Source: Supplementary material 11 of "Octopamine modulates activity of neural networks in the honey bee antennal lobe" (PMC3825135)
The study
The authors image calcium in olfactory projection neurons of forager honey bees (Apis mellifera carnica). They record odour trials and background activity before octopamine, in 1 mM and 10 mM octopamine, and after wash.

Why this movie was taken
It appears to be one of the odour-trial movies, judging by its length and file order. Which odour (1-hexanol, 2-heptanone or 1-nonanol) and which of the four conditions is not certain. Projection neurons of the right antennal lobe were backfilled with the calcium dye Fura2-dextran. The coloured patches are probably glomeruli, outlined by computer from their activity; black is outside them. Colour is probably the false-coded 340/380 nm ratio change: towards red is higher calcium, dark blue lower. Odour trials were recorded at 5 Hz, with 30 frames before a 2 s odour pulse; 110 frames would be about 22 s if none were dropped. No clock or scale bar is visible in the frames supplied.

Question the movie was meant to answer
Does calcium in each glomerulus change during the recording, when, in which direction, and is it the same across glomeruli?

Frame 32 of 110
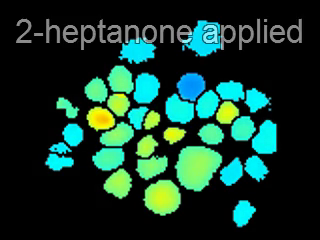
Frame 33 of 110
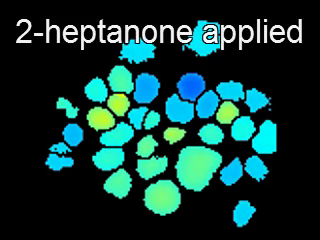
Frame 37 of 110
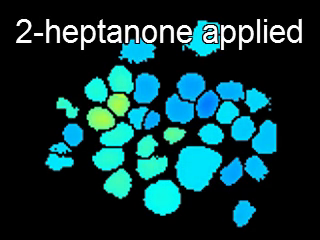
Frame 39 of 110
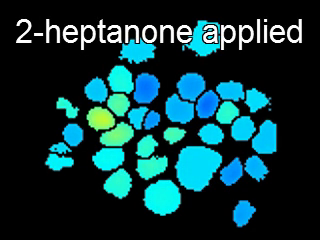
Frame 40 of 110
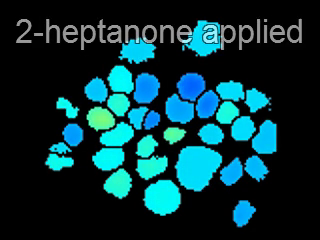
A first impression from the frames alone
A brief strong onset response turns into a depression lasting about 8 s, while the touching twin stays near baseline. Seen: this glomerulus is among the strong responders in frame 32, falls below its pre-odour level by frame 37, and is the lowest or nearly the lowest patch in frames 44-56. It stays low until about frame 84. The glomerulus touching it barely responds in frame 32 and stays near baseline in the same frames. Such a sharp boundary argues against broad scattered light, movement or bleaching. Known: brief excitation followed by inhibition occurs in bee projection neurons. Inference: slow inhibition, strong after-hyperpolarisation or receptor silencing may be confined to one glomerulus. The depression is long for a 2 s pulse, but the glomerulus sinks again late in the movie, so part may be spontaneous.

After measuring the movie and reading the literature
Smell briefly excites, then quiets one glomerulus
In one bee, a two-second puff of 2-heptanone makes one small cluster of smell-relay neurons flash on and then sit below its resting calcium level for about nine seconds, a kind of long dip that the paper already plots and mentions.

What went against the first reader comes first. The touching twin is not a steady control: it dips too. The long dip appears in only 2 of 4 trials with this odour. Its cause, its dependence on odour identity and its presence in other bees could not be tested.

The movie is the untreated 2-heptanone trial. I turned the false colours back into a relative calcium signal for each patch. The small interior glomerulus jumps in frame 32, loses most of the rise within one frame and falls below its pre-odour level while the odour is still on. In frames 44-56 it is 0.122 below baseline, 5.1 standard deviations and the lowest of 31 patches. It stays low in most frames from 39 to 84, about 9 s. Of 15 patches with a clear onset, it is the only one that then drops this far. The typical patch fell just 0.013, although 24 of 31 sag slightly late on.

The twin follows the target at about one fifth of its size (r = 0.86). In its own noise it dips by 3.8 standard deviations here and by more than the target in 1 mM octopamine. Scattered light or a split glomerulus would do this, but shared input is not excluded. Other neighbours do not dip, so the effect is still local.

In the same animal the long dip returned in 1 mM octopamine, was brief in 10 mM and was absent in wash. Four odour-free segments show no similar dip, but they are short and may be scaled differently. I put an odour-evoked dip in the control trial at about 85%. Network inhibition is only the favoured cause, at about 50%, and is untested.

The source paper already plots it. In Fig. 3a, one row has a brief onset and then a long blue bar in pre, a shorter one in 1 mM, a dash in 10 mM and none in wash. Only 1 of 31 patches fits those four blocks well, this one, though I read the times by eye knowing the trace. The legend notes 'long-lasting inhibitory responses'. PMC11377060 lists brief excitation followed by inhibition as a recurrent bee profile.

Loss of the dip across conditions is not good evidence for octopamine: saline controls in Fig. 5b also lose negative responses by the last block. The finding is real, ordinary and already published.

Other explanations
1. Spontaneous dip (about 7%): against, the same trajectory in 2 of 4 trials and none in four odour-free segments; for, it is absent or brief in the other 2 trials, and the odour-free segments are short.

2. Bleaching, drift or global scatter as main cause (about 5%): against, the median ROI falls 0.013 while the target falls 0.122, and it partly recovers (-0.032 late). For a small contribution: 24 of 31 ROIs end below baseline.

3. Twin shows a sharp border: not supported. Twin dips at -3.8 SD (control) and -5.1 SD (1 mM OA), at about one fifth of the target's size. Scattered light, a dim fragment or a split glomerulus together about 65%; a separate weak glomerulus with shared input about 35%, since the pair's correlation is not special in wash. Local confinement still has support from ROIs 22 and 23, which do not dip, and from only 3 of 31 ROIs reaching -2 SD (16, 15, 11).

4. Movie-only display artefact (under 3%): Fig. 3a has a matching row.

5. Intrinsic after-hyperpolarisation: possible; Ca-dependent K channels are reported in bee projection neurons (PMC5774781). Not tested here.

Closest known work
Nearest: PMC3825135 (source, opened). Very probably the same trace in Fig. 3a; long-lasting inhibition named in the legend. Left over: only the individual description of this glomerulus.

PMC11377060 (eLife 2024, opened): bee projection neuron calcium profiles include prolonged inhibition (group 2), excitation followed by post-stimulus inhibition (group 5) and short phasic excitation followed by inhibition (group 8); 251 of 546 responses (46%) have an inhibitory component; coherent post-odour image for about 10 s. Same: response class and cell type. Differs: 5 s stimulation in the passages read, no octopamine. Left as new against it: nothing in kind.

PMC5774781 (opened): Ca-dependent K channels in bee projection neurons; possible mechanism only.

PMC1770915 and PMC5960692: search results only, not opened.

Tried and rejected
First segmentation gave no regions because the last frame fades to black; redone. MOESM17 is raw greyscale, so its zero traces in a check are discarded. Sliding windows over MOESM18 in a check were spoiled by title cards; a check replaces them. Twin as a flat control: rejected. Claim that the target is the lowest ROI on every measure: rejected; in 1 mM OA the twin is lower in SD units. A check listed folders of movies not opened this session; not used. Odour specificity (1-hexanol, 1-nonanol) could not be tested: all five openings were spent.

